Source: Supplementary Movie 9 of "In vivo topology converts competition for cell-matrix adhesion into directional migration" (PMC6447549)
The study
The authors use cephalic neural crest cells of Xenopus laevis embryos to ask how migrating cells integrate two secreted signals, the chemokine Sdf1 (Cxcl12) and Semaphorin 3A (Sema3A). They test the signals in culture and in embryos.

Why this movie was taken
It is part of the description of the cytoskeleton in cultured cells. Cells express EB3-GFP (white on black), which labels the growing ends of microtubules as moving spots, or comets; a dimmer signal fills the cell. Three panels: left ("Control"), cells on Fibronectin; middle ("+Sdf1"), on Fibronectin with Sdf1 added in solution; right ("+Sema"), on Fibronectin plus coated Sema3A (dose for this movie not stated). Confocal microscope, 40X objective, one picture every 2 s for 4 min. The file opens with a title card, and the last frames are marked "REPEAT", so the sequence appears to be played more than once. No clock in the frames shown; scale not stated.

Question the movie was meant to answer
How do growing microtubule ends behave in neural crest cells in each of the three conditions, and do the conditions differ?

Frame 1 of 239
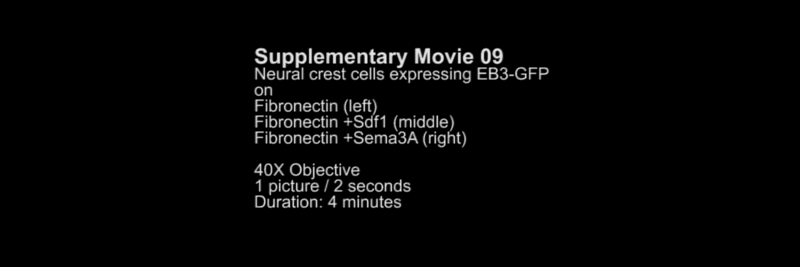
Cephalic neural crest cells of Xenopus crawl on fibronectin, which they grip through integrins while actin pushes a lamellipodium forward. Their microtubules usually radiate from around the centrosome, with plus ends that grow, pause, shrink and regrow as they explore the cell edge. EB3 recognises the GTP-like tubulin cap at a growing end and leaves as that cap matures or is lost, so each EB3-GFP comet reports an end that is growing now; paused, shrinking or stable microtubules carry no comet. In other work, plus ends typically grow at roughly 10 to 20 µm per minute, so pictures every 2 s should resolve individual runs, while 4 min allows only modest cell movement.

The experiment compares cells on fibronectin alone with cells given soluble Sdf1 or coated Sema3A. From earlier studies, Sdf1 acts through Cxcr4 and favours Rac1-driven protrusion, whereas Sema3A acts through neuropilin–plexin receptors and tends to reduce Rac activity, adhesion and spreading. Microtubule growth could change directly, or only because the cell's shape and the room for growth change.

The frame shows only the title card, with no cells, so the state of the microtubules in any condition cannot yet be judged.

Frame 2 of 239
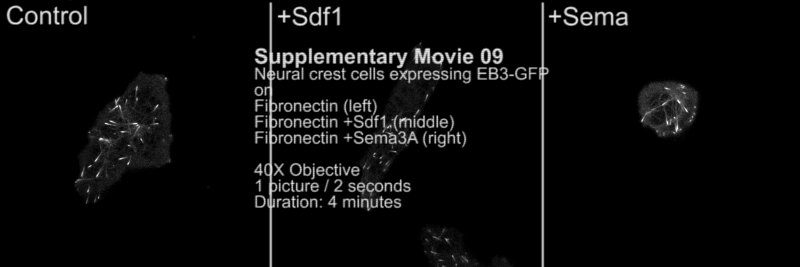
Microtubules are growing in all three conditions at the start, so Sema3A has not abolished plus-end growth in the cell shown. What differs first is the space they grow in. The control cell is well spread, and its EB3 comets fan out from a central region, probably around the centrosome, and line up along a tapering extension. The main Sdf1 cell is long and narrow, with many comets lying along its axis, as expected if its shape channels growth.

The Sema3A cell is small and round, consistent with weak adhesion to fibronectin. Its comets reach close to the cell edge, and EB3 also faintly marks whole microtubules, some curving around dark areas that are probably yolk platelets or the nucleus. This lattice labelling may reflect higher EB3-GFP levels, so only the bright tips should be read as growing ends. With one still image and one or two cells per condition, growth speed and run length cannot yet be compared.

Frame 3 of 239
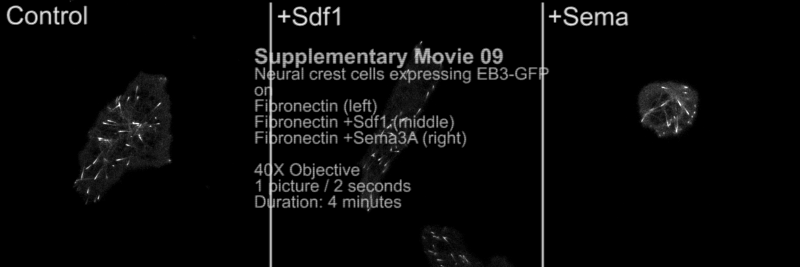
Microtubules keep growing in all three conditions while the cells hold their shape. The comets have shifted only slightly, as expected if this is a single 2 s step, which is long enough for tubulin to add to plus ends but too short for visible crawling or spreading.

The Sdf1 cell gives the clearest direction. Several comets in its lower half have each advanced a short way toward that end of the cell, roughly parallel to the long axis, while those strung along one flank of its upper half move toward the upper end and another runs sideways toward the margin. Growth is therefore outward along the axis both ways from the midsection, with some plus ends still exploring the flanks. Two comets near the side edge dim, which could mean pausing or loss of the cap, but one picture cannot separate that from leaving the focal plane.

The control's comets also creep outward within its fan. The Sema3A cell keeps its bright tips and curved lattice and stays round. No difference in growth speed can be claimed yet.

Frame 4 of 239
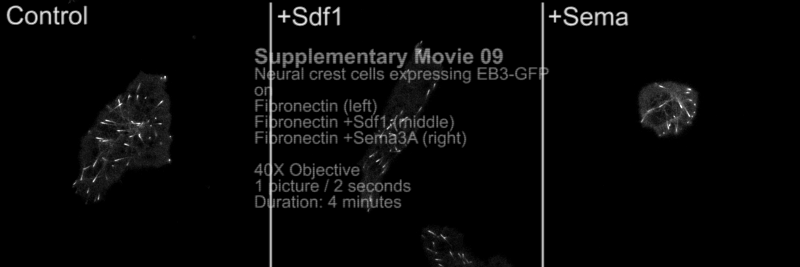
The microtubules in the Sdf1 cell continue growing along the paths already seen, so the outward bias in its lower half now holds over a second step. Three or four comets there advance a short way toward that end, and the more sideways one moves closer to the margin. Farther up, several comets sit in line on a diagonal track whose leading tip has moved on, so these plus ends may be following the same bundle, although neighbouring microtubules could also line up by chance.

At the side edge, one dim comet is no longer distinct and the other remains faint. This fits growth slowing or stopping near the margin, but the fading title and loss of focus limit that reading.

The control keeps its fan of growing ends, and the Sema3A cell stays round with bright tips on its curved lattice. Their growth speeds still cannot be ranked.

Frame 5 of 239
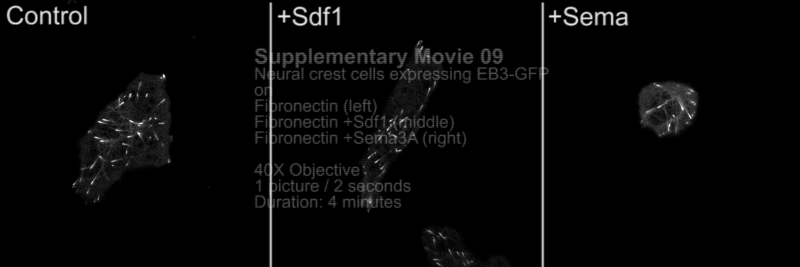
The microtubules in the Sdf1 cell keep growing outward along its axis, so their direction persists over a third step. Four comets in the lower half advance toward that end again, the two nearest the inner flank slightly farther than the others, and the leading tip on the diagonal track also moves on, while the comets lining the flank of the upper half advance the opposite way, toward the upper end. Such persistence fits plus ends adding tubulin without interruption along paths set by the narrow cell.

At the side margin, the faint comet is still visible and a second small spot has appeared just below it. This weakens my earlier suggestion that growth was stopping there: a new end may have arrived, growth may have resumed, or an end may have come back into focus. The clearing title also makes brightness a poor guide. Near the opposite flank, one spot in a small cluster is lost while its neighbour remains.

The control and Sema3A cells keep their outlines and growing ends, with no new difference between conditions.

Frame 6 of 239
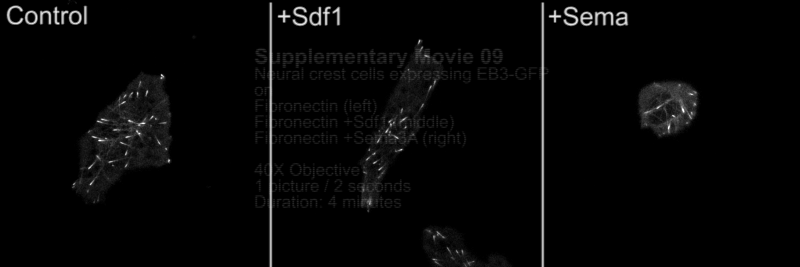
The microtubules in the Sdf1 cell keep growing toward whichever end they are nearer, now over a fourth step. The four comets in the lower half and the leading tip on the diagonal track each move on by a small, similar amount, and the comets along the upper flank move toward the upper end, so these ends are probably adding tubulin steadily, without a pause long enough to lose their caps.

Growth is not all axial, however. Near the middle of the cell, one elongated comet advances obliquely toward the inner flank, across the line of its neighbours. The narrow shape therefore biases plus ends along the axis without forcing all of them into it.

At the opposite side margin, the upper spot fades while the one below it persists and looks more elongated. A growing end is thus still present close to the membrane, although focus could explain the fading.

The control fan and the round Sema3A cell keep growing ends within nearly unchanged outlines, and still give no basis for ranking growth speeds.

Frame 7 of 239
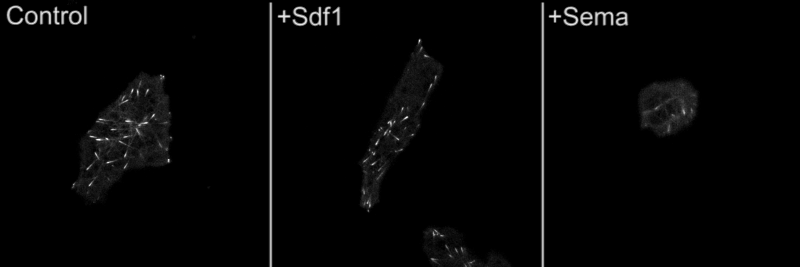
The microtubules of the Sema3A cell are still growing, although their signal drops sharply in this step. The cytoplasmic haze loses about a third of its brightness and the sharp tips and lattice somewhat more, all at once. If plus ends had lost their caps en masse, the released EB3-GFP should have kept the haze level or raised it, so a focus or illumination change is the likelier cause, and the near loss of several spots by the outer margin should not be counted as growth stopping.

The comets that remain can be followed. One moves slightly along the long curved bundle toward one side of the cell, and another advances a short way down the opposite flank. Their diverging courses suggest that growth is directed outward here too.

The cell's outline also begins to change: its upper shoulder swells while the rest of the margin stays put, so the edge is already being pushed out there, and only faint haze with hardly any comets fills the swelling.

The control and Sdf1 cells show no comparable dimming and keep their established patterns of growing ends, so this drop is not a difference in response between conditions.

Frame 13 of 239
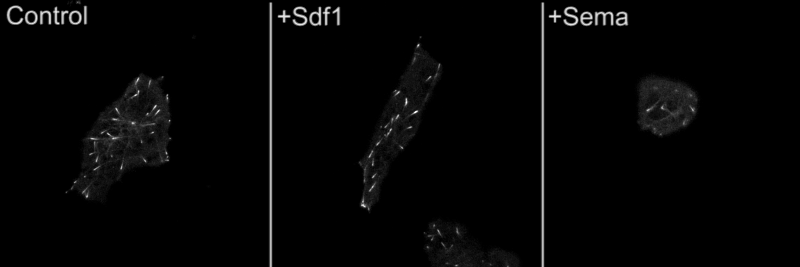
The control cell's microtubules grow outward from a central organising region, so the fan behaves as a radial array seeded there, probably by the centrosome. A small group of comets leaves this centre and diverges toward the straighter flank, while another heads toward the opposite upper margin. In the tapering extension, several comets advance to its end, and EB3 spots enter a thin process lengthening from its corner, suggesting that microtubules can probe slender protrusions. Some comets vanish near the side margins as new spots line the straighter edge, consistent with runs ending there while other ends arrive.

The Sdf1 cell's growing ends accumulate at its narrow tip, while other comets creep toward the broad end.

The Sema3A cell's swelling moves. Within about 12 s it passes from the upper shoulder across the upper margin to the top of the flattened flank, and the shoulder draws in behind it. Its front sweeps along the edge roughly four times faster than comets grow, and it holds haze with few comets, so plus ends are not leading it. A bleb, in which pressure lifts membrane off weak cortex, is the likelier cause, although actin and myosin are unlabelled.

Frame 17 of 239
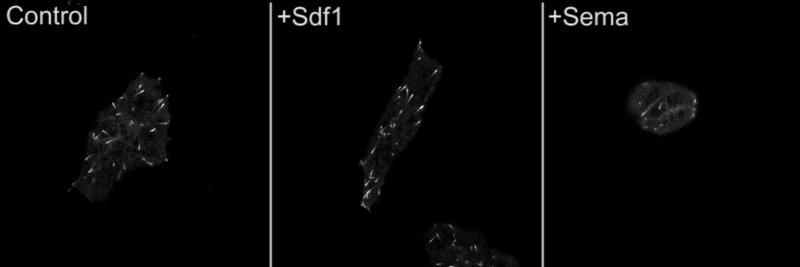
The Sema3A cell's bleb travels on round its margin. The swelling that crossed the upper edge now spreads down the formerly flattened flank, which rounds out over about 8 s, while the upper margin behind it settles. Continuous sideways travel fits membrane detaching from cortex at the leading side of the bleb while cortex recovers behind. In the F-actin movie of this study, another Sema3A cell throws out a similar smooth lobe beyond its bright cortex, which supports blebbing. At first the new part of the bulge contains only EB3 haze, with no visible microtubules, and its edge outruns the comet growing toward its base, so microtubule growth is probably not driving it. A few EB3 spots appear inside only later, suggesting that plus ends enter once space exists. Other ends reach the opposite margin and line it as spots. The cell is therefore poorly spread but actively changing shape.

The control's tapering extension loses most of its interior comets as runs end there, while its fan persists. The Sdf1 cell keeps its axial growth in both directions, with new comets arriving near the narrow tip.

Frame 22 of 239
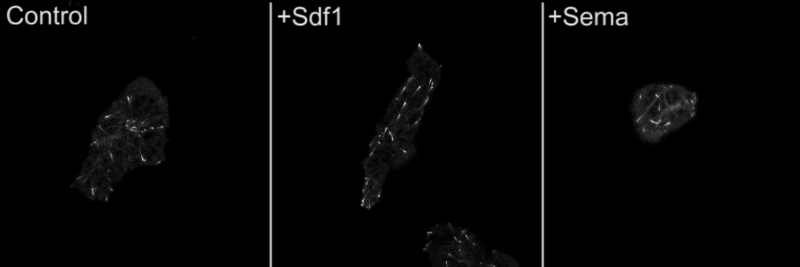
The Sema3A cell's bleb keeps moving round the margin in the same direction. It passes from the flank to the lower margin, which swells over a few frames, while the part of the flank it left draws back. This is one bulge advancing along neighbouring cortex rather than separate bulges at unrelated sites, although actin and myosin are unlabelled. EB3 haze fills the newly swollen edge first, while the brightest comets stay behind it, some running across its base. That again argues against microtubules pushing it out. Ends elsewhere keep growing, including one creeping along the long bundle toward the margin.

The Sdf1 cell's ends advance in files toward its broad end, but a smooth, nearly comet-free lobe forms there ahead of most of them, and another swells from one flank within about 6 s. The control's upper margin rounds up as its comets there end, while new ones leave the centre. Edge expansion ahead of microtubules is therefore not special to Sema3A, though the control and Sdf1 lobes could be lamellipodia rather than blebs.

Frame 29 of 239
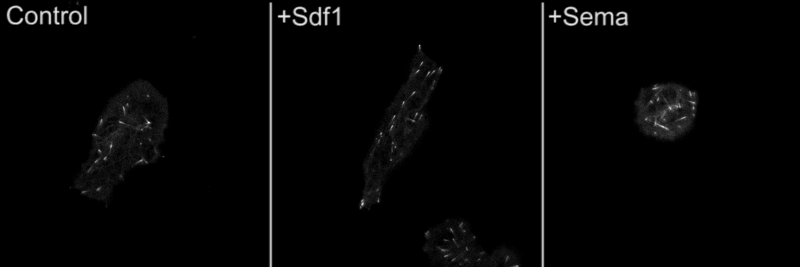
The Sema3A cell's bleb completes most of a circuit and stops. The swelling passes along the lower margin to the opposite flank, whose concave edge fills out, and by about 12 s into this interval the outline is nearly round and holds. From the upper shoulder to here it has taken about 40 s. A row of EB3 spots appears in the former lower bulge as it flattens, then mostly disappears, so plus ends probably enter late and stop growing or leave focus at the membrane. New spots gather deeper in the cell, possibly near the centrosome, while the long diagonal bundle fades.

The Sdf1 cell's flank lobe also travels, sliding up the side toward the broad end at a similar pace before settling as a wider flank, so this one too looks more like a bleb than a lamellipodium. Comets turn toward it and advance into the end lobe that was nearly empty, while few remain near the narrow tip. The less elongated neighbour in the same panel shows a radial spread, suggesting that shape, rather than Sdf1 alone, makes growth axial.

The control sends a file of ends back into its tapering extension, but few reach its rounded upper margin.

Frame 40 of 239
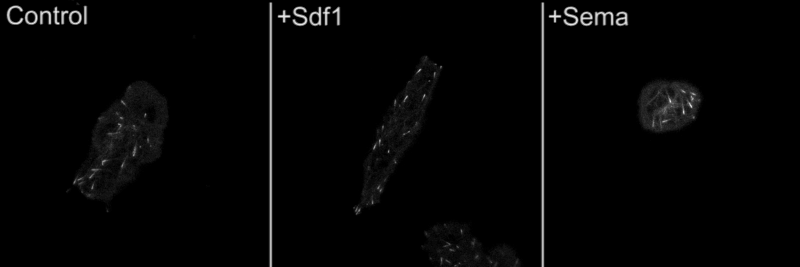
The Sema3A cell's growing ends go from spread all round to concentrated on one side. A long comet in its lower part runs to the lower margin, breaks into a row of spots there and is lost. Another slides along the upper margin and fades, while new ends head for the opposite flank. The side left behind keeps its faint lattice and haze but almost no comets, so its microtubules probably persist without growing, though focus could contribute. Meanwhile the lower margin draws up and the cell becomes wider than tall. After a pause of about 16 s the margin starts to swell again, at the same upper shoulder where the first bleb began, and the expansion heads for the upper margin, so a second circuit is probably starting from a recurrent weak site.

The control releases a burst of comets from its centre that diverge, reach the straighter flank together and vanish, supporting runs that end at the edge. Others crowd its tapering extension, leaving the upper lobe nearly empty.

The Sdf1 cell loses the spike at its broad end, and that end draws back slightly. Comets return to the narrow tip, which edges outward, so growth there is episodic.

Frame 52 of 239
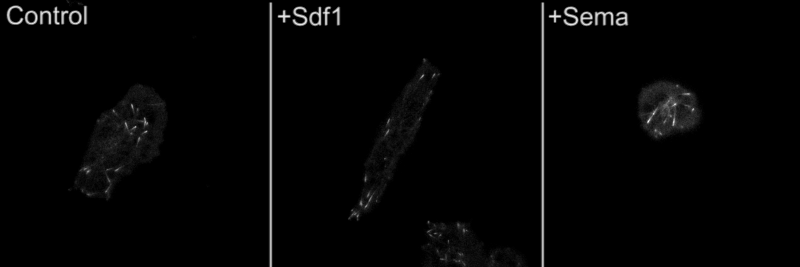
The Sema3A cell's microtubules now grow from one shared focus, so this rounded cell does have a radial array, probably seeded at the centrosome. After the ends on the crowded flank reach the margin and mostly vanish, a cluster of comets emerges near the cell centre and fans out toward the lower and opposite sides. The one-sided growth I noted earlier was therefore a passing phase, perhaps reflecting bursts of regrowth rather than stable polarity.

The bleb makes a second, broken circuit in the same direction: the upper margin swells and smooths out, then the lower margin balloons within a few frames and subsides as the adjoining flank expands. No bulge is seen crossing the flank between the first two, so detachment there was probably skipped or out of focus. EB3 spots appear in the lower bulge only after it forms, again favouring pressure over microtubule pushing.

In the control, new comets crowd the base of the previously empty upper lobe while others reach the end of the tapering extension. The Sdf1 cell's midsection loses many comets, but growing ends gather along its narrow tip, which extends slightly, so axial growth persists.

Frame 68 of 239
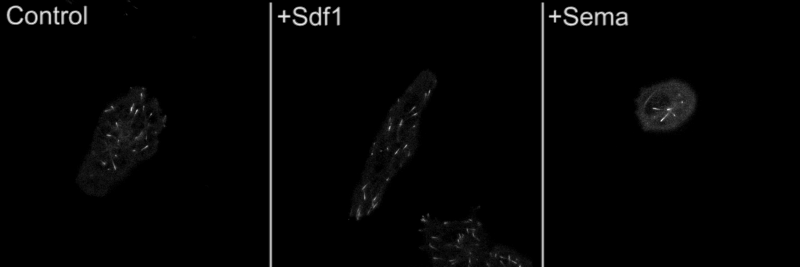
The Sema3A cell's microtubules go through a lull and then regrow from the same focus, so its radial array fires in bursts. Peripheral comets reach the margin and disappear until little is left but a bright cluster at the focus. New comets then leave it, and two become long streaks, one passing along the edge of the large dark area, probably the nucleus. The haze stays visible during the lull, so whole-cell dimming does not explain it, although ends could still have left the focal plane. A faint curved microtubule borders the dark area without a bright tip, fitting a persistent, non-growing polymer. The swelling lingers at the lower margin, then continues up the flank away from the nucleus to the upper shoulder and the edge of the upper margin, turning the angular outline into a smooth oval. It advances during the lull too, which again separates it from plus-end growth.

The control's growth shifts the other way along its axis: comets fill the once-empty upper lobe and reach its margin, while the tapering extension empties and its corner process is lost. The Sdf1 cell's midsection widens and refills with comets, some oblique, as its upper end rounds up and retracts slightly. Growth again follows available space, with no clear speed difference.

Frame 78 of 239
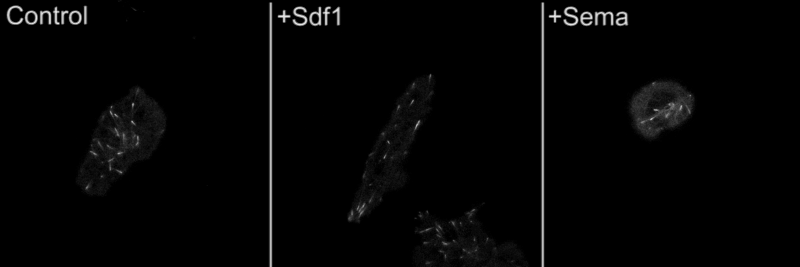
The Sema3A cell's microtubules complete the burst that began at the central focus. Comets run beneath the probable nucleus to the far flank, while others cross the shorter distance to the opposite margin, trailing faint tracks back to the focus. Most are lost near the edge as a new cluster forms at the focus, so another round of growth follows the first. Meanwhile the bleb sweeps on in its usual direction, over the upper margin, then out along the flank beside the nucleus, then into the lower margin within about two frames. Plus ends had reached that flank and lower margin beforehand, but the site is already predicted by the bleb's travel, so they need not have chosen it. The lower bulge itself holds mainly haze, which still argues against direct pushing.

The control's comets return to its tapering extension as those in the upper lobe disappear, leaving it smooth and nearly empty. The Sdf1 cell sends ends to both tips while its midsection thins out and a small comet-free lobe swells from one flank. Repeated waves of growth are therefore not confined to Sema3A.

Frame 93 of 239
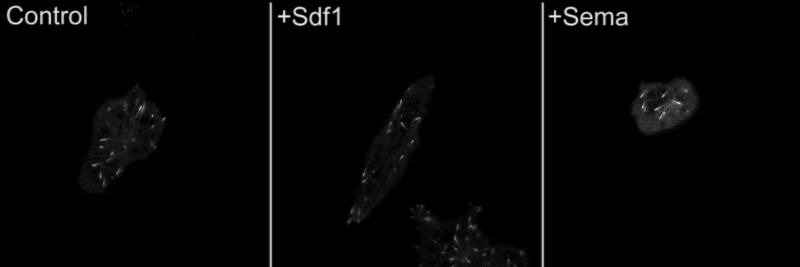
The Sema3A cell's bleb runs another half circuit without a break. The lower bulge swells, then the expansion passes to the flank away from the nucleus and up it toward the shoulder, where it ends as a broad rounded lobe. This resembles the circus movements known from dissociated amphibian embryo cells, in which a bleb spreads sideways as membrane probably keeps detaching from the cortex. The lobe fills mainly with haze, and its front again moves several times faster than the comets, so microtubules trail it.

Beneath this, the central focus forms a clear star and sends out another burst. One comet runs up to the upper margin, and what may be the same end then heads back over the probable nucleus. Some ends I counted as stopping at the edge may therefore have been deflected.

The control's comets fan toward the upper flank opposite its smooth lobe, and that flank then bows outward within a few frames, while others refill the upper lobe. Here growth precedes expansion, though causation is unproven. The Sdf1 cell's side lobe slides along its flank and flattens into a wider midsection, comets line both flanks, and fewer occupy either tip.

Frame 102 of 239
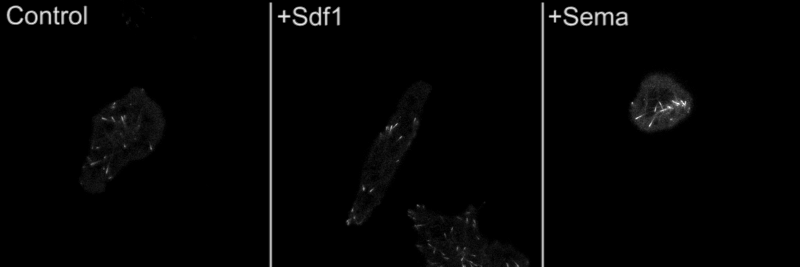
The Sema3A cell's travelling bleb now moves on to the upper margin, supporting the circus-movement reading. The upper edge domes out within about three frames and then holds, while the flank it left draws in slightly and becomes angular. The dome stays filled with haze, with no clear comets to the end of the interval, so microtubules still trail the expansion.

Its growing ends instead point elsewhere. Two long comets advance steadily from the focus toward the opposite lower margin, and those along the far flank run down it and disappear. The comet over the probable nucleus keeps heading inward from the upper margin, which strengthens the case for plus ends turning back at the edge. Meanwhile a dense file of new comets gathers beside the focus, starting another burst.

The control's upper lobe loses most comets and rounds off as new ends appear nearer the centre. The Sdf1 cell's upper end also empties, blunts and retracts slightly, while comets gather below it and a few persist at the lower tip. Loss of growing ends and edge retraction coincide here, without showing which comes first.

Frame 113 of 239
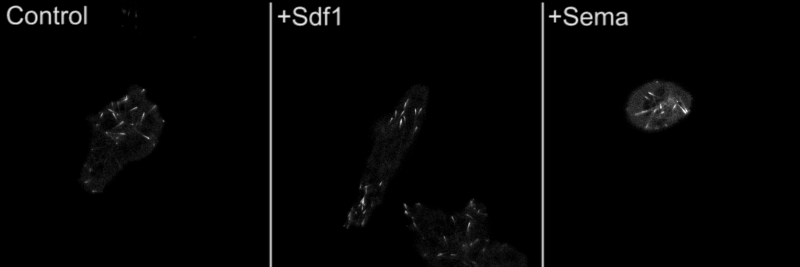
The Sema3A cell's bleb passes from the upper margin to the neighbouring flank and then subsides. The indented shoulder fills with haze within about four frames, the dome flattens, and the cell settles into a smooth oval. A single EB3 spot appears at the dome's apex and stays there, so a plus end probably arrived late and lingered at the cortex.

The microtubules launch the burst that was gathering. The first two long comets are lost toward the lower side, then a new pair leaves the focus and follows nearly the same diverging courses, perhaps guided by existing microtubules. Another comet crosses the probable nucleus toward the upper margin. On the opposite side, bright ends press into one corner, which becomes pointed, and persist there for more than 10 s instead of vanishing on contact.

The control's comets spread radially through its upper lobe to the margin as its extension largely empties. The Sdf1 cell sends files into both ends, refilling the upper one without extending it, while a smooth, comet-free lobe begins to swell from the flank between them. Loss of growing ends at the upper end was therefore temporary, and their return alone does not drive protrusion.

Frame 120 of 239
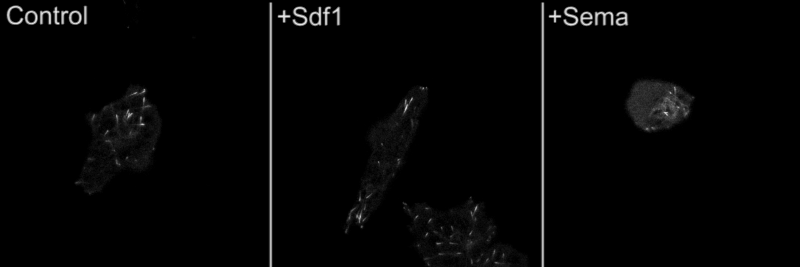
The Sema3A cell starts to swell again on the side opposite its pointed corner. The long comets there vanish first, uniform haze then fills that half, and the flank and upper margin round out slowly into a broad dome, this time spreading back toward the upper margin rather than onward. The haze also covers the former dark areas, with a fairly sharp boundary against the remaining lattice and comets. Cytoplasm has probably flowed into the focal plane and excluded or displaced microtubules and organelles, so some comet loss may reflect displacement rather than halted growth. Ends persist on the other side, around the pointed corner.

The Sdf1 cell's two files advance in opposite directions, several ends reaching the upper tip and others crowding the lower one. Small new comets then appear in its empty midsection, while its side lobe grows and stays nearly without ends.

The control's comets reach its upper margin, and a long one is lost at the side flank. A corner spike on its extension lengthens slightly with an EB3 spot inside. In the last two frames its lower side margin balloons into a smooth lobe filled with haze, so sudden bulging ahead of microtubules happens without Sema3A as well.

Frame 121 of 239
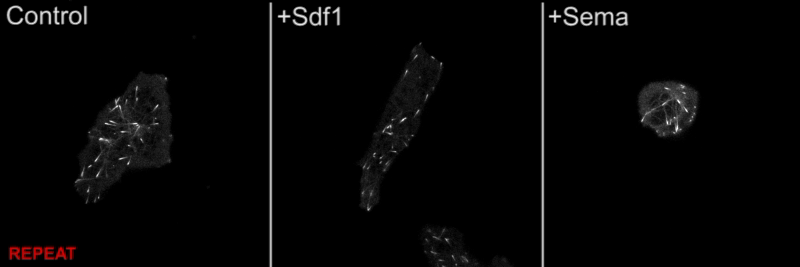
The cells do not change abruptly here: the recording has restarted, as "REPEAT" marks, so this jump runs from the end back to the start. It does allow the net change over about 4 min to be read.

The Sdf1 cell has moved along its axis. Between start and end its upper end retracts by roughly a fifth of the cell's length and its narrow lower end advances by about a sixth, so it shifts almost as a whole and shortens only slightly. Its neighbour's edge shifts the opposite way along that direction, so stage drift alone cannot explain this. The small retractions seen earlier therefore add up: the cell probably crawls with its lower end leading, at about a sixth of the speed of its comets, although comets grow toward both ends.

The control has drawn in its margins, losing about a third of its area, and ends with about half as many, dimmer comets than the radial array it began with; bleaching may contribute. The Sema3A cell gains little ground despite its blebbing, and its initially widespread star of microtubules ends confined beside the haze-filled bleb. One cell per condition cannot establish a treatment effect.

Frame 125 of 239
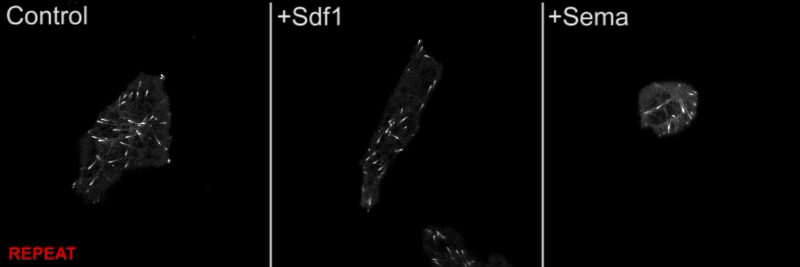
This replay covers the first 8 s or so again, so it adds detail rather than independent evidence. The control cell's microtubules already grow as a radial array: comets creep from a bright centre toward the tapered flank, a loose row advances toward the upper margin, and another streak heads for the straighter side.

The growing ends fare differently at the edge. Comets at the end of the tapering extension dim or disappear, probably as their caps are lost, although focus could contribute. At two corners of the straighter side EB3 instead brightens and persists, with several spots gathering at the upper one. Plus ends may be held or guided there, perhaps at adhesions, which are unlabelled. The outline barely changes, so their arrival brings no immediate protrusion.

The Sdf1 cell's comets run outward toward both ends and also enter the thin spike at its upper end, while the Sema3A cell's comets become somewhat dimmer within the same rounded outline.

